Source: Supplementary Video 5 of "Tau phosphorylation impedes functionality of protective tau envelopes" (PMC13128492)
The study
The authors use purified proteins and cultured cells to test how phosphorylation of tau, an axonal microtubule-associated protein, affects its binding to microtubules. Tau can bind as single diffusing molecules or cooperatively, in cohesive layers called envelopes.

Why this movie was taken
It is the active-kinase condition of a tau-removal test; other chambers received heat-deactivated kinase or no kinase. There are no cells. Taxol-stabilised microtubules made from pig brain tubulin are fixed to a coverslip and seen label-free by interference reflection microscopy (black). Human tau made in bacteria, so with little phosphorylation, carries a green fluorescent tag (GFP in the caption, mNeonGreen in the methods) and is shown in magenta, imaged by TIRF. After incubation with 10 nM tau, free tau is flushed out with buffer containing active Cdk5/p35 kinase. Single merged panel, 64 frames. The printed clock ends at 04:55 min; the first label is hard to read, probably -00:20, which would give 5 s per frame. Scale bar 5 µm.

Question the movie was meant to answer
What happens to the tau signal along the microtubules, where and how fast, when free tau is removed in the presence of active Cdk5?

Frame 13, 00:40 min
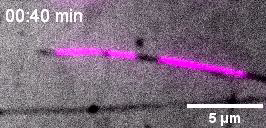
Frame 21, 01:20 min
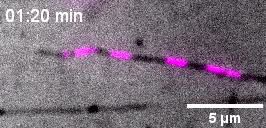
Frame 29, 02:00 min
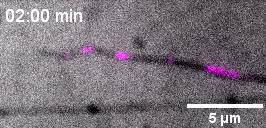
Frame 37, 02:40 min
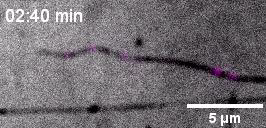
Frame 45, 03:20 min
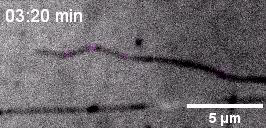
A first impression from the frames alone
The microtubule bends in two local steps, each roughly following tau loss on that part of the lattice. Frames: the left part becomes wavy from about 01:00 to 02:00, while its envelope breaks up. The right stretch bows clearly later, about 02:10 to 03:05, with a sharp bend where the last right islands disappear. The left tip barely moves, and the bent shape then persists to 04:55. The notes describe mainly one arch; the local, sequential timing is additional. Inference: if tau holds a compacted lattice, its loss could lengthen each bared segment and buckle it between surface anchors. Detachment, flow or a change in taxol with the buffer could also act, especially as the bare neighbour moves too.

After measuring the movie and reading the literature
Microtubule buckles as its tau coat is lost
As tau comes off one surface-anchored microtubule, its traced path becomes about 1% longer and it buckles into lasting waves, roughly in step with tau loss; but only 2 of 5 tau-losing microtubules measured bent, so the cause stays open.

Not testable here: where along the filament the lattice expands, since there are no marks on the tubulin and one end leaves the field. And of five tau-losing microtubules measured in three movies, only two bent. What follows is about one filament.

That filament, coated by two tau envelopes, is nearly straight when free tau is flushed out with active Cdk5. As the envelopes fragment it becomes wavy and stays so. The left half grows a bump of about 375 nm and the right end a kink of about 260 nm, over noise of 4-25 nm. Its path lengthens by 135-180 nm in 14.3 um, depending on smoothing, while the left tip holds its place.

The reader's timing is half right. The left reaches half its excess at frame 22 and the right at frame 31, but both begin at frames 14-15. The right climbs in two pulses, gaining 16-18 nm per um bared in each phase. "Each part bends where tau leaves" fails in the middle, which loses 4.3 um of tau and straightens.

Is it tied to tau? Raw correlation with bared length is weak evidence, because time fits nearly as well. With the time trend removed, whole-filament excess still follows tau (0.57 and 0.73), but section results depend on the tau measure: left follows intensity and not bared length, right the reverse. The bare neighbour, the stated refutation test, gains no more than about 5 nm over 9.0 um, although one end of it lifts.

The other movies are mostly against a general rule. With dead kinase one microtubule bows as its envelope shrinks, while two segments lose tau without bending further. In Video 3 tau is lost from a stretch that stays straight to within 20 nm, though this envelope lies at a free end.

I favour re-expansion of a lattice that tau had compacted, at about even odds. Taxol was in the flush, and papers I opened credit a 2022 study with tau compacting taxol microtubules; that study was unreadable here. Slack fed from outside the field remains a serious rival. The paper prints the wavy filament in Fig. 2f without comment. This is a visible but unmeasured detail, likely a consequence of a known effect. Fiducial-marked tubulin with kinase-free tau removal would decide it.

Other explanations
1. Axial feed from outside the field, or stored slack released as anchors let go when tau changes surface contact (about 25%). For: right end unseen, middle straightens, 3 of 5 microtubules do not bend. Against: excess follows tau loss beyond time. Cannot be excluded without fiducials.
2. Out-of-plane slack or partial detachment (about 15%). For: the bare neighbour loses IRM contrast at x 155-180 from about frame 13 and partly regains it; contrast rises at the right kink (0.79 to 0.92) and falls at the bump (0.55 to 0.45). Against: left-end contrast flat (0.43 to 0.41); stable shape.
3. Taxol or buffer change acting on all lattice (about 5%). Methods put 10 uM taxol in the flush, and 9.0 um of bare neighbour did not lengthen in-plane; its lifted end is not measured.
4. Flow (about 3%): alternating bend directions and a delayed onset argue against it.
5. Tracing artefact (about 2%): cannot create the bends; smoothing does change the size, and the same tracing gives no gain on the neighbour.

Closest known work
Nearest opened: PMC13619133, which states, citing Siahaan 2022, that tau displaces taxol and compacts the taxol lattice. PMC11471893 and PMC13095656, opened, cite the same. Same: tau-dependent lattice spacing on taxol microtubules. Different: no buckling or removal time course in the passages read.
PMC10505170, opened: unequal taxol expansion of isotype segments gives sinusoidal gliding paths; waviness from spacing differences, but motors and no tau.
PMC9613621 (Siahaan 2022), tried, not in the open collection, unread: it may already show this. PMC5937683 (Peet 2018), tried, unread.
Left as possibly new: the label-free, time-resolved record of an anchored filament gaining about 1% path length as its envelope dissolves, in one filament.

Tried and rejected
Two clean sequential steps: both sections start at frames 14-15. Strictly local lengthening: the middle is bared without gain. Bump following local tau loss: already about 40% raised at frame 15 with about 75% of local tau left. R 0.995 as proof: time does nearly as well. Left excess cannot be told from middle tau loss (0.90 and 0.81). The right-section correlation with its own intensity loss (0.55) fails when cumulative series are detrended (0.14).
Unusable measurements: full-length Video 3 trace after about frame 34 jumps to 47 nm, most likely because a bright particle lands on the filament (seen), so it was redone on the clean right stretch. Video 4 trace scatters 1-64 nm, and the Video 6 bare top filament scatters 2-75 nm beside a parallel neighbour: neither is used for or against.

